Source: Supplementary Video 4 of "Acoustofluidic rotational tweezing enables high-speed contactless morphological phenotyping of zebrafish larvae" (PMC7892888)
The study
The authors build a chip in which sound waves from a transducer drive a single swirling flow in a fluid channel, intended to turn zebrafish larvae about their long axis without touching them. Views from many angles are used to build 3D models and measure body shape.

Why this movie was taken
It is part of a test of the system on larvae exposed to alcohol. Larvae were placed in egg water with 1.5% ethanol at 4 days post fertilization (dpf) for 24 h and imaged at 5 dpf, anaesthetised with Tricaine. PTU was added to reduce skin pigment. Three panels are stacked vertically, apparently one larva per panel, in greyscale transmitted light with no fluorescent marker. The supplement describes all three as ethanol-exposed; the main text also cites this movie when discussing controls, and the panels carry no labels. The exact line filmed is not stated for this movie. The printed clock runs from 00:00:00:00 to 00:00:06:15; the last field is probably video frames (about 6.6 s in total). No scale bar.

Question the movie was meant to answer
How do ethanol-exposed larvae move in the device, and what does their body shape look like from different angles?

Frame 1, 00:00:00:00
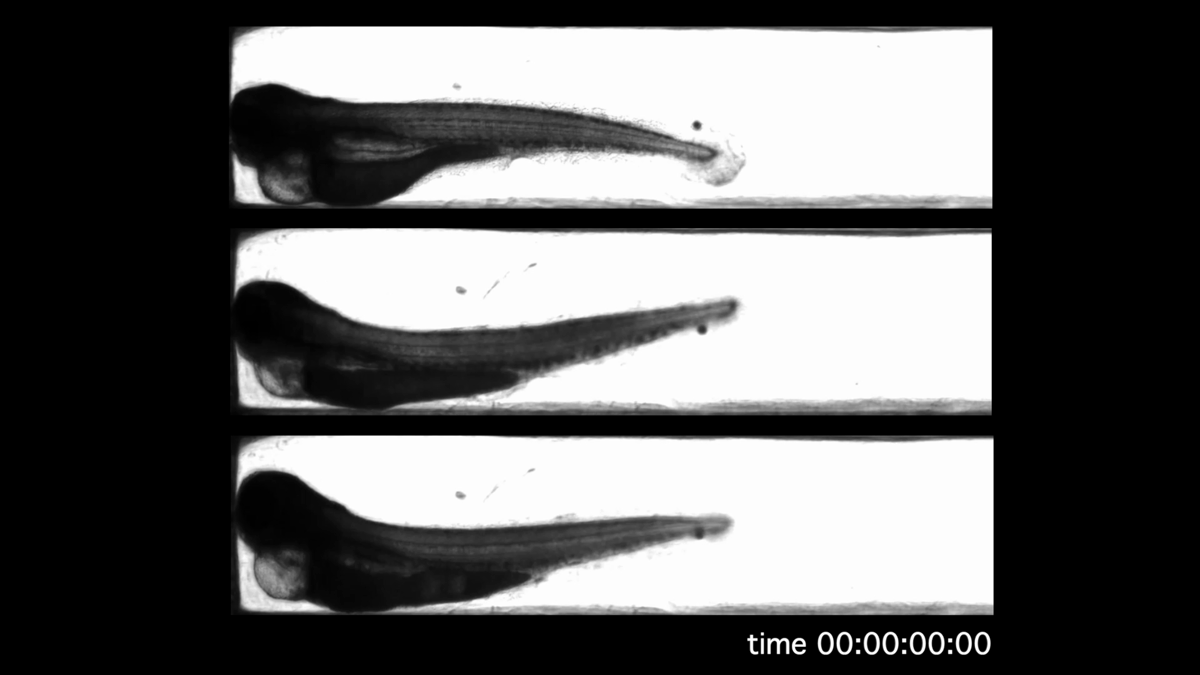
Each 5 dpf zebrafish larva is built around the notochord, a stiff rod of fluid-filled cells flanked by segmented swimming muscle, with the heart in a thin pericardial sac just ahead of the yolk. Normally the axis is nearly straight, the yolk is largely used up by this age, and the heart lies in a small fluid space. At usual doses Tricaine blocks sodium channels in nerves more than in muscle (PMC4121177), so the muscle gets no command to swim; whole-body turning should therefore come mainly from the acoustic flow, which will show whether a body's shape affects how it rolls and will expose that shape from other sides.

All three larvae start roughly side-on, belly down. Each has a bulging, translucent pericardial sac, suggesting fluid accumulation (oedema), and a bulky, opaque yolk region reaching back toward the vent, consistent with yolk retention. The middle and bottom larvae are swaybacked (lordosis): the trunk sags and the tail rises, turning the back outline by about 20 degrees. The top larva's tail drops gently, about 11 degrees, the same direction as the roughly 6 degrees in a 5 dpf larva filmed elsewhere in this study and not described as exposed, so its axis is close to normal. That larva also lacks the sac bulge and has a dark oval under the notochord, probably its gas-filled swim bladder; no such oval stands out here. In other work, 1.5% ethanol from 4 dpf gave lordosis and oedema in about half of larvae (PMC3759341), so these bodies fit exposure, but without panel labels I cannot assign the cause.

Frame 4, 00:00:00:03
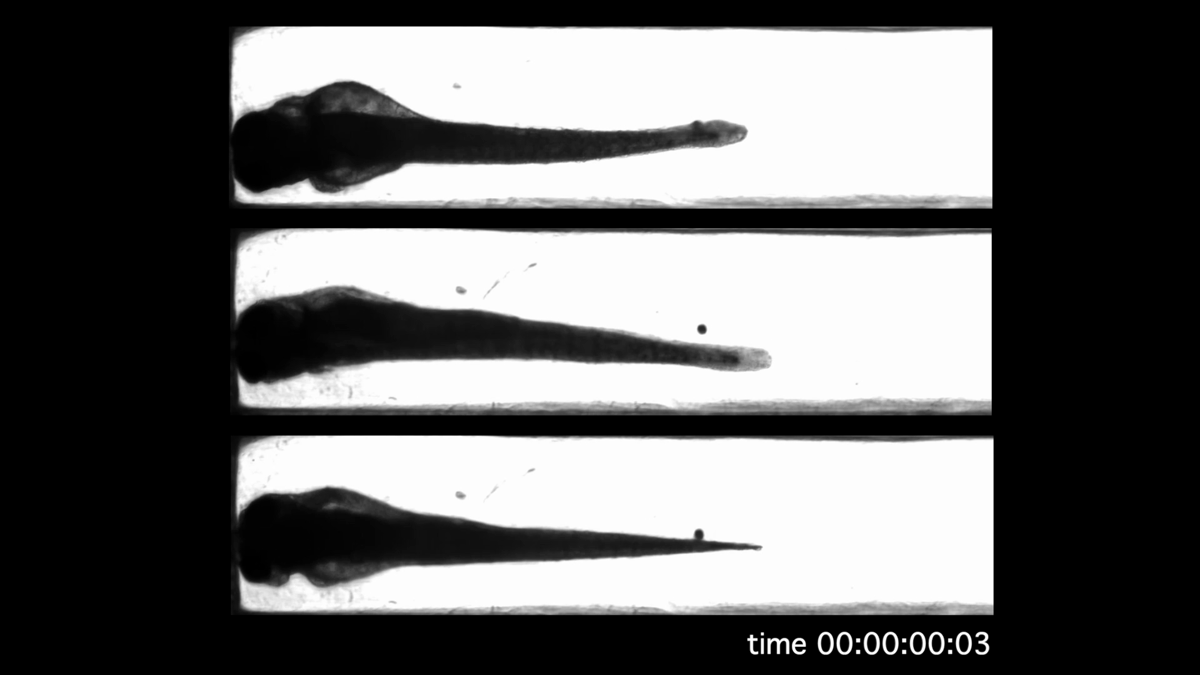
The larvae roll as whole bodies through roughly a quarter turn, from side-on to near dorsal or ventral views; I cannot tell which of the two. Head, trunk and tail turn together without the travelling side-to-side bends of swimming, which fits anaesthetised larvae, their motor nerves silenced, being carried by the acoustic flow. The middle larva starts to turn first and the bottom one lags, perhaps because body shape or starting position alters the torque.

The turn shows that the axial bends lie mainly in the dorsoventral plane: each trunk now looks nearly straight. The trunks darken because light crosses their full depth, through spinal cord, notochord and gut or yolk. Translucent tissue bulges from both flanks beside the yolk, most strongly in the top larva; it could be distended body wall, folded pectoral fins or both. The pericardial sacs have turned out of profile, not emptied.

The middle larva's tail fin fold is now visible, so its earlier faintness did not mean the fin was missing.

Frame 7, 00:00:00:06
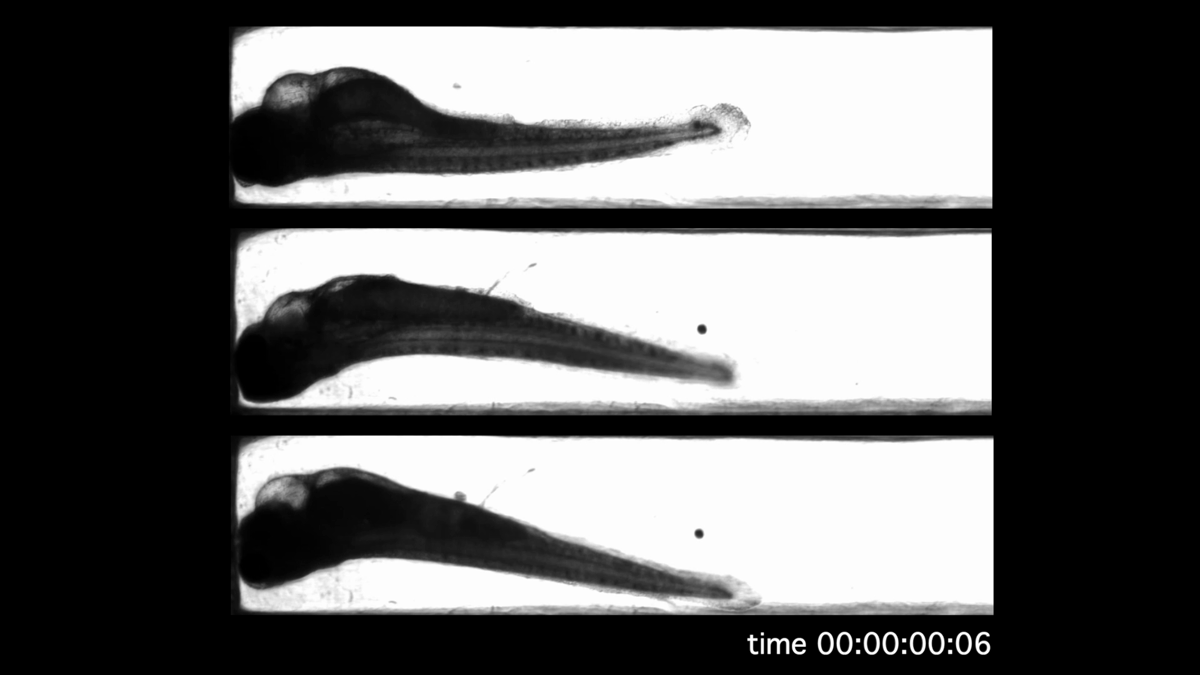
The larvae complete about half a turn from their starting pose and are now roughly side-on, belly up. The top and middle bodies reach this view first, and the bottom larva lags and remains more oblique, its tail fin now swung against the channel wall. None shows a swimming bend, so passive rolling in the acoustic flow still fits.

The body curves turn with the animals: the top tail still bends toward its belly, while the other two trunks still bow ventrally with their tails angled dorsally. Had gravity made them sag, inversion should have shifted the curve, so the bends are probably fixed in the notochord, muscle or both.

The pericardial sacs return to profile, still distended, as expected for fluid confined around the heart. Opaque yolk runs back along the middle larva's trunk toward the vent, strengthening the case for retention. The bottom larva's tail fin fold is now spread, so it is present; the middle one's thin fin is hard to see because its tail tip is out of focus in this view, so its apparent shortness is not evidence of damage.

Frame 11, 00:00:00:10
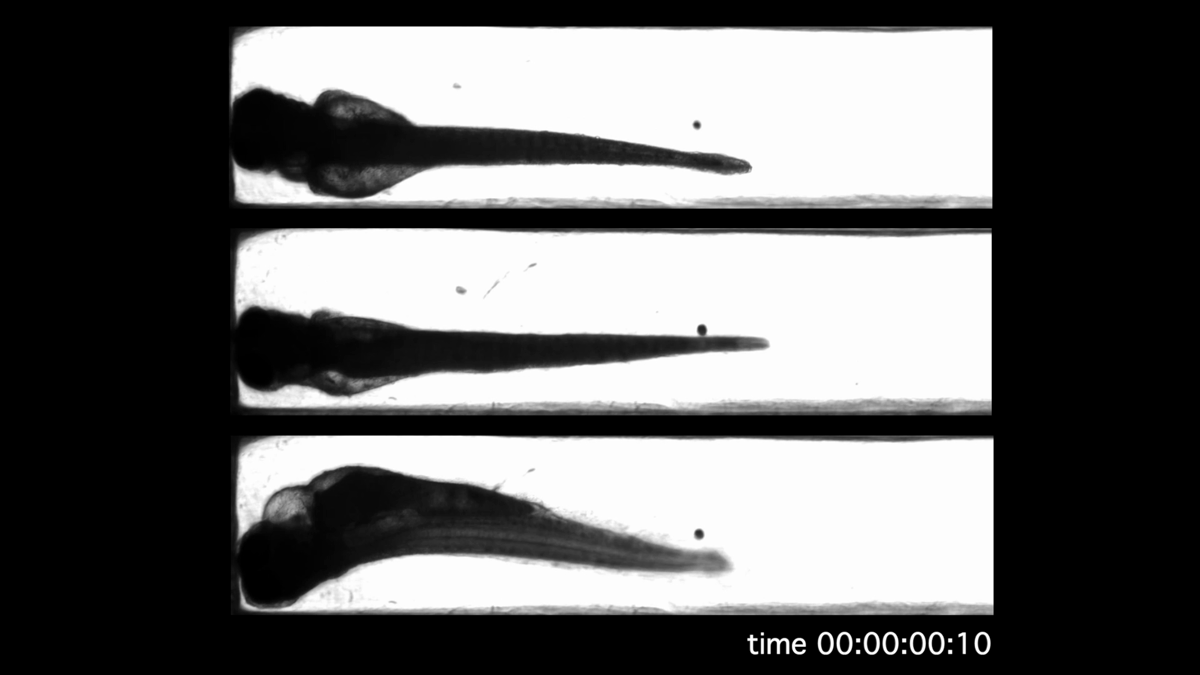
The larvae roll unevenly: the top and middle animals turn quickly into a second dorsal or ventral view, then linger there, while the bottom one reaches true belly-up profile late and only begins to turn out of it at the end. None makes a swimming bend, so a torque that varies with body orientation probably sets the pace, with flow, body shape and uneven yolk mass all possible contributors. The flank outlines differ from those in the first quarter turn, so the larvae are probably showing the opposite face and turning on in one direction.

The top and middle trunks again look nearly straight, supporting dorsoventral curvature. Translucent bulges reappear on both flanks beside the yolk, larger in the top larva, so they are bilateral. In the middle larva a short free tip projects from one bulge, probably a pectoral fin, whereas the paler tissue behind it lies under a smooth outline that runs back into the trunk, as distended body wall would.

In the bottom larva, the pericardial sac is round and taut, with darker tissue at its base that may be the heart. Opaque yolk or gut tapers toward the vent, and the paler strip between it and the notochord could be gut, uninflated swim bladder or fluid.

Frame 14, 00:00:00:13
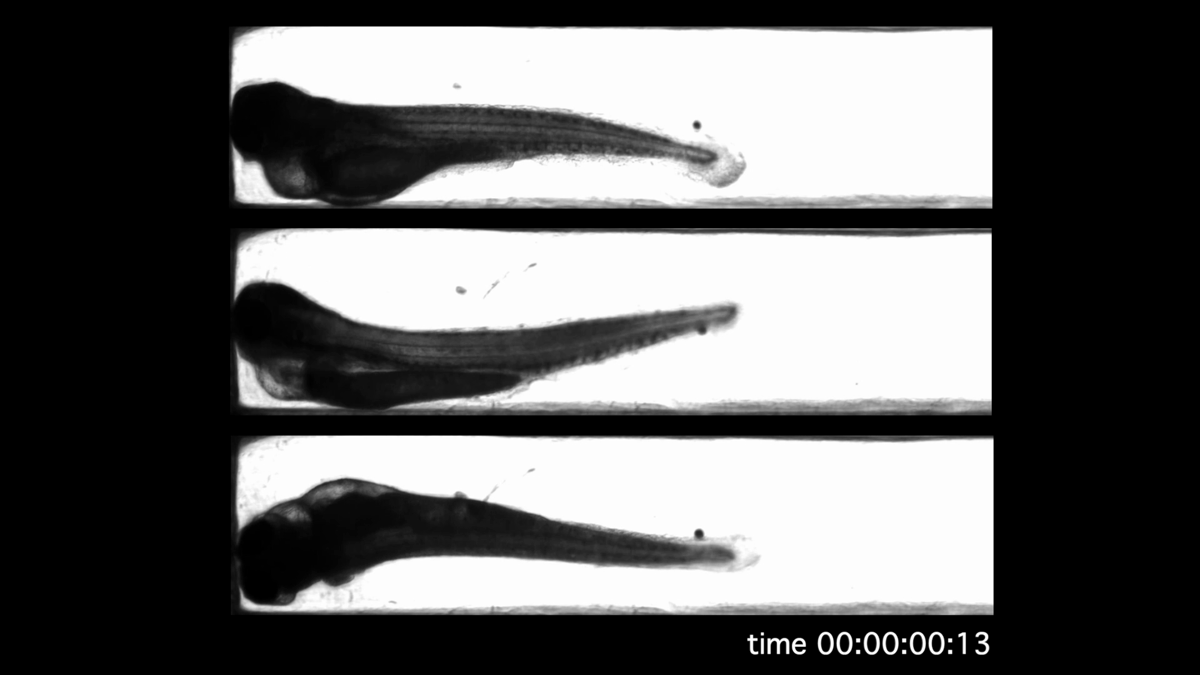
The top and middle larvae roll from their lingering dorsal or ventral view back to near belly-down profile, completing nearly a full turn in about half a second. The bottom larva is still leaving belly-up profile, its pericardial sac swinging out of outline. The same specks recur in every panel, so the larvae were probably filmed in turn in one channel, making its lag more likely due to body shape, starting pose or drive than to a different chamber.

The top tail again bends ventrally, and the middle trunk again bows ventrally with its tail raised. Recovering the starting shapes strengthens the case for fixed curvature.

In the top larva, the lower flank bulge narrows into a translucent rim at the belly edge as the body rolls, while a small fin-like lobe shows on the other flank. A smooth rim behind the fin favours body wall distended by fluid over pectoral fins alone. At the start, in cleaner profile, opaque yolk lay almost at the belly edge, so the fluid probably sits beside the yolk and not beneath it. The middle larva's opaque yolk extends well back along the trunk, consistent with retention.

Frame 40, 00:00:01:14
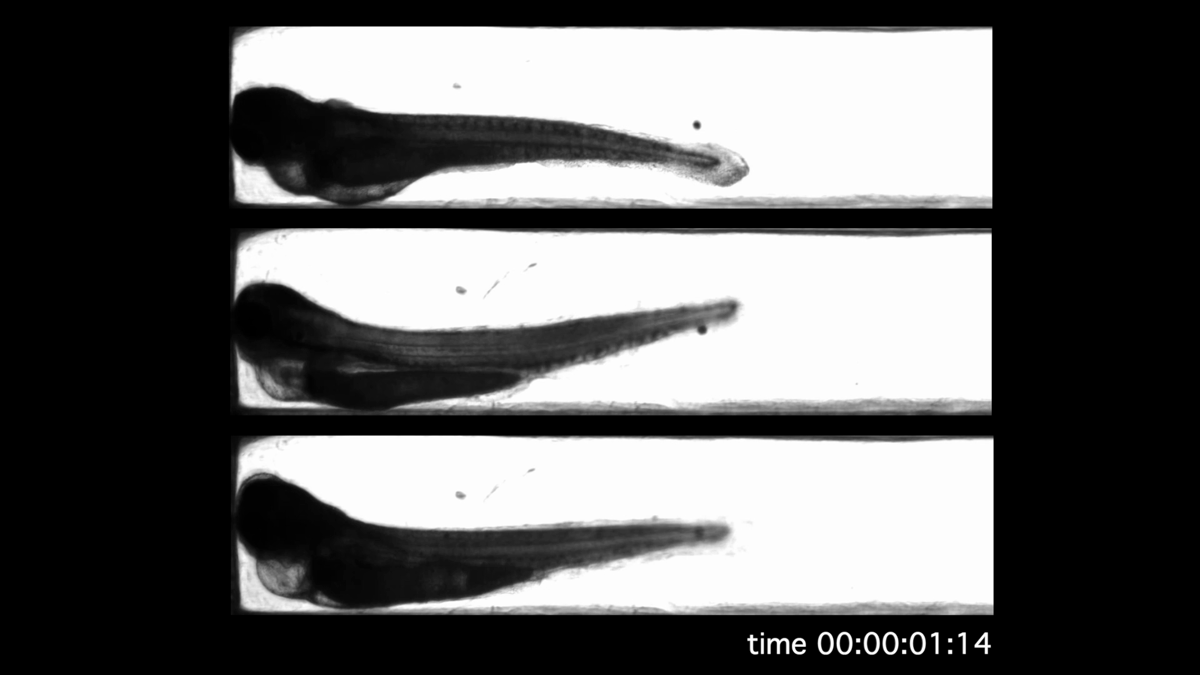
All three larvae keep rolling as whole bodies without swimming bends. The top and middle animals come back to near belly-down, making about one turn per half second on the printed clock. The bottom larva reaches belly-down only now and then, at about 00:20 and again at the end, with a full belly-up view between them. It has made about two turns since the start against three for the others, so its lag is a slower rate and not just a late start. Body shape, flow or drive strength could each explain this.

The bodies hold their form: the top tail still bends ventrally, the other two trunks still bow ventrally, and the pericardial sacs stay distended, so the oedema and curvature are not products of one pose.

The top larva's translucent rim widens in oblique views, whereas in cleaner profiles opaque yolk lies almost at the belly edge, so the tissue is mainly lateral. The larva filmed elsewhere in the study, not described as exposed, has flanks flush with the trunk and pectoral fins standing free as thin blades. Against that comparison, most of each bulge here is probably fluid-swollen body wall, with a folded fin adding a small lobe at its front.

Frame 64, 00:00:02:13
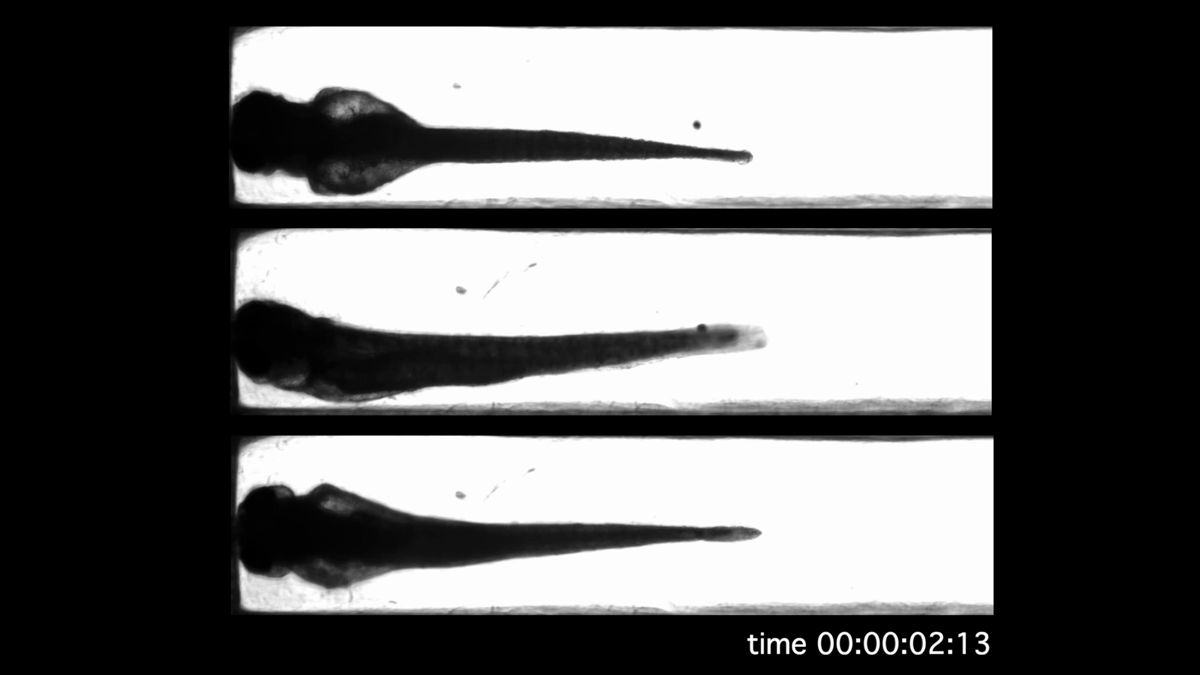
All three larvae keep rolling passively, without swimming bends. The bottom larva takes about 0.8 s to return to belly-down, against roughly half a second per turn for the other two, so its slower rate persists. Its tail reaches the channel wall just before each belly-up view. The sacs and axial curves recover in each profile, so rolling has not visibly altered the bodies.

The tail fins turn as median fins should. The top larva's fin spreads in profile and is edge-on in the present dorsal or ventral view. The middle larva's fin narrows to a sharp edge when the flank bulges are symmetrical and spreads as the body turns oblique, so it is not twisted out of the midline; it looks faint in profile because the tail tip is then out of focus.

The flank bulges start abruptly behind the head and taper backward on both sides. A small rounded lobe at the front of each probably marks the pectoral fin; the paler, mottled tissue behind it runs smoothly into the trunk, as fluid under stretched skin would, especially in the top larva.

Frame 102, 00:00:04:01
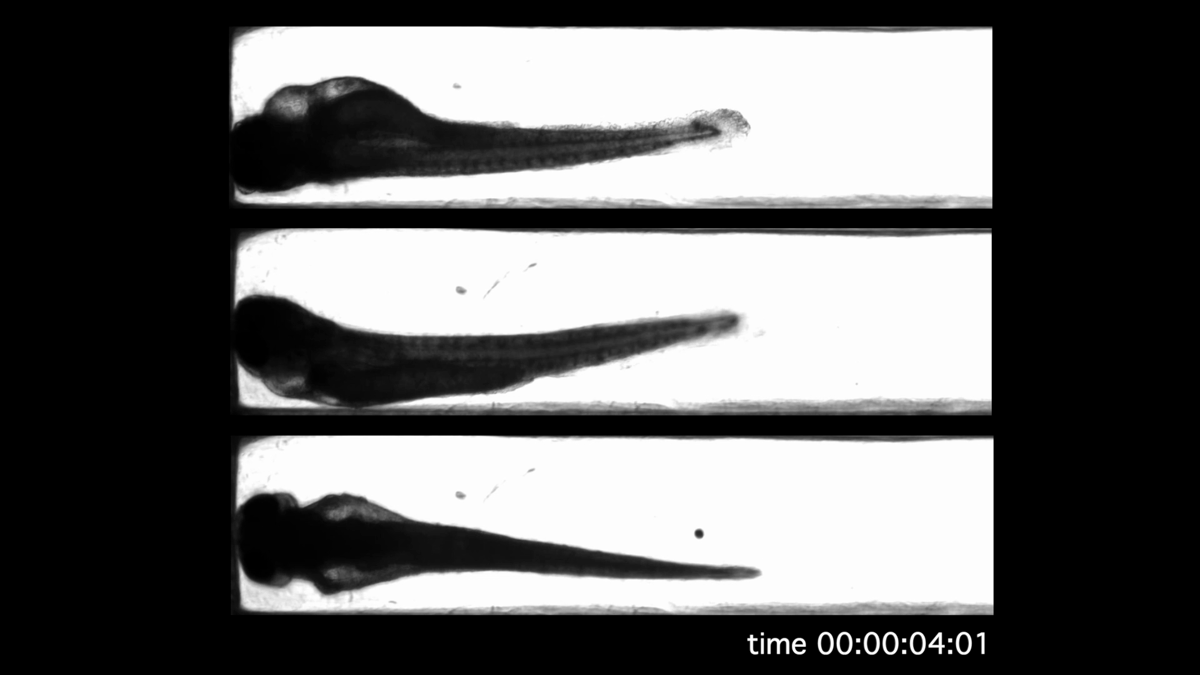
The three larvae are mechanically steady: the acoustic flow keeps rolling them without swimming bends, and each recovers its own form. The middle larva completes a turn in roughly 0.5 s and the bottom one in nearly 0.9 s, still lingering belly-up before reaching its dorsal or ventral view. The pericardial sacs remain distended and the axial curves unchanged, so repeated turning has not visibly harmed these bodies.

Clean profiles during the rolls show the bottom larva's notochord as a continuous pale rod, bowed along with the trunk but not sharply kinked. Opaque yolk or gut runs farther back in the middle and bottom larvae than in the top one. Above this mass the middle and bottom larvae have a slender pale strip and the top larva a deeper pair of pale bands split by a dark line. These could be gut, uninflated swim bladder or fluid; they lie level with the flank bulges, so some may be the same fluid seen from the side. None resembles the dark oval that is probably the inflated bladder in larvae not described as exposed.

The middle and bottom tail fins look edge-on when the flank bulges are symmetrical, as median fins should; in the middle larva's profile the tail tip is out of focus.

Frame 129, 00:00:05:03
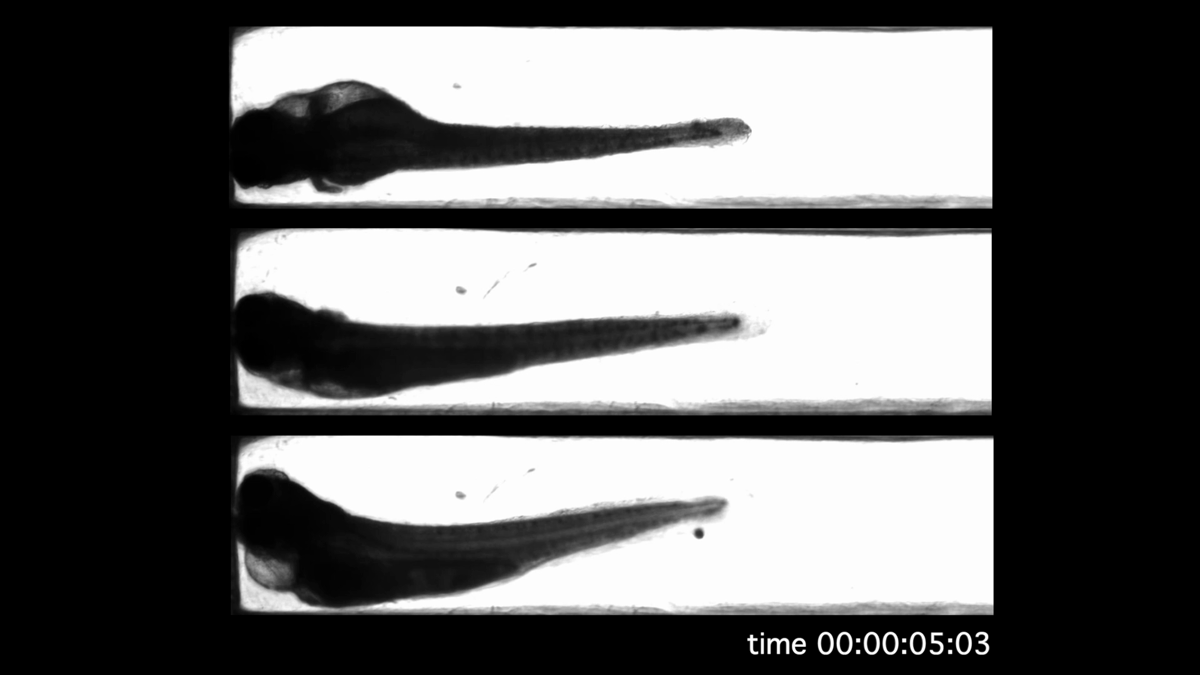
The acoustic flow keeps rolling the three larvae without visible swimming bends, consistent with continued Tricaine anaesthesia. The top and middle animals return to nearly the same pose in about half a second, whereas the bottom one takes that long for roughly half a turn, pausing belly-up. Their pericardial sacs remain distended and their axial curves recover, so there is no visible progression of either defect over these few seconds; both were present before rolling.

The oblique views separate two translucent regions: the round pericardial sac and, behind a dark boundary, the flank bulge. The flank tissue is therefore unlikely to be a simple extension of pericardial fluid. As the middle and bottom larvae turn, a small nub remains on the dorsal side, probably the pectoral fin, while the mottled translucent tissue on the opposite flank stays under a continuous smooth outline, as swollen body wall would.

In belly-up profile, the bottom larva's dark ventral mass contains paler patches toward the vent, perhaps gut lumen or thinner tissue; it is probably not all retained yolk.

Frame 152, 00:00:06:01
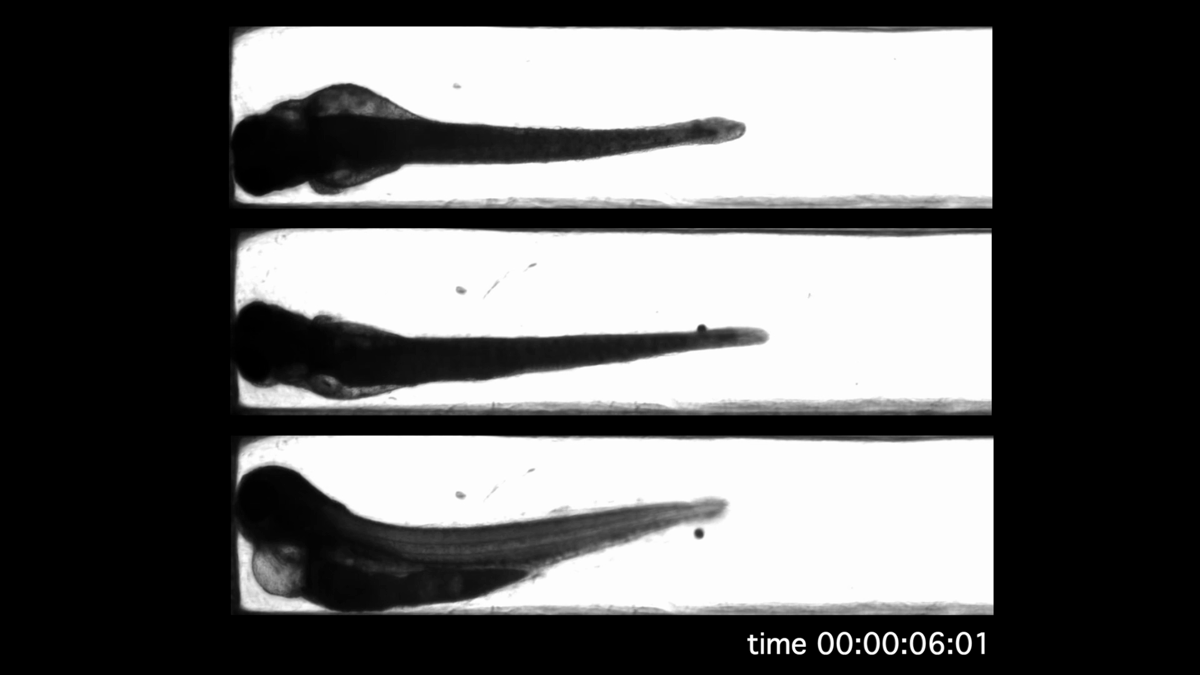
The larvae keep rolling passively in the acoustic flow without swimming bends. The top and middle animals still need about half a second per turn, but the bottom one now takes about 0.9 s, compared with 0.8 s at the start, so it is slowing. Its tail meets the channel wall each time it nears belly-up, which may add drag. Pericardial sacs and axial curves have not visibly changed, which suggests that the flow turns the larvae without straining these tissues.

The bottom larva's pale strip keeps its place between notochord and ventral mass in both belly-up and belly-down profiles, and the paler patches in the mass recur faintly. These are therefore internal structures, probably gut, fluid or thinner tissue, with no sign of a large gas-filled bladder. Darker tissue, perhaps the heart, stays at the dorsal rear of the fluid-filled sac, though beating cannot be separated from rolling.

In the top and middle larvae the flank bulges merge smoothly backward into the trunk, which favours swollen body wall. A short free tip on one flank of the middle larva marks a pectoral fin at the front of the bulge, so both tissues contribute.

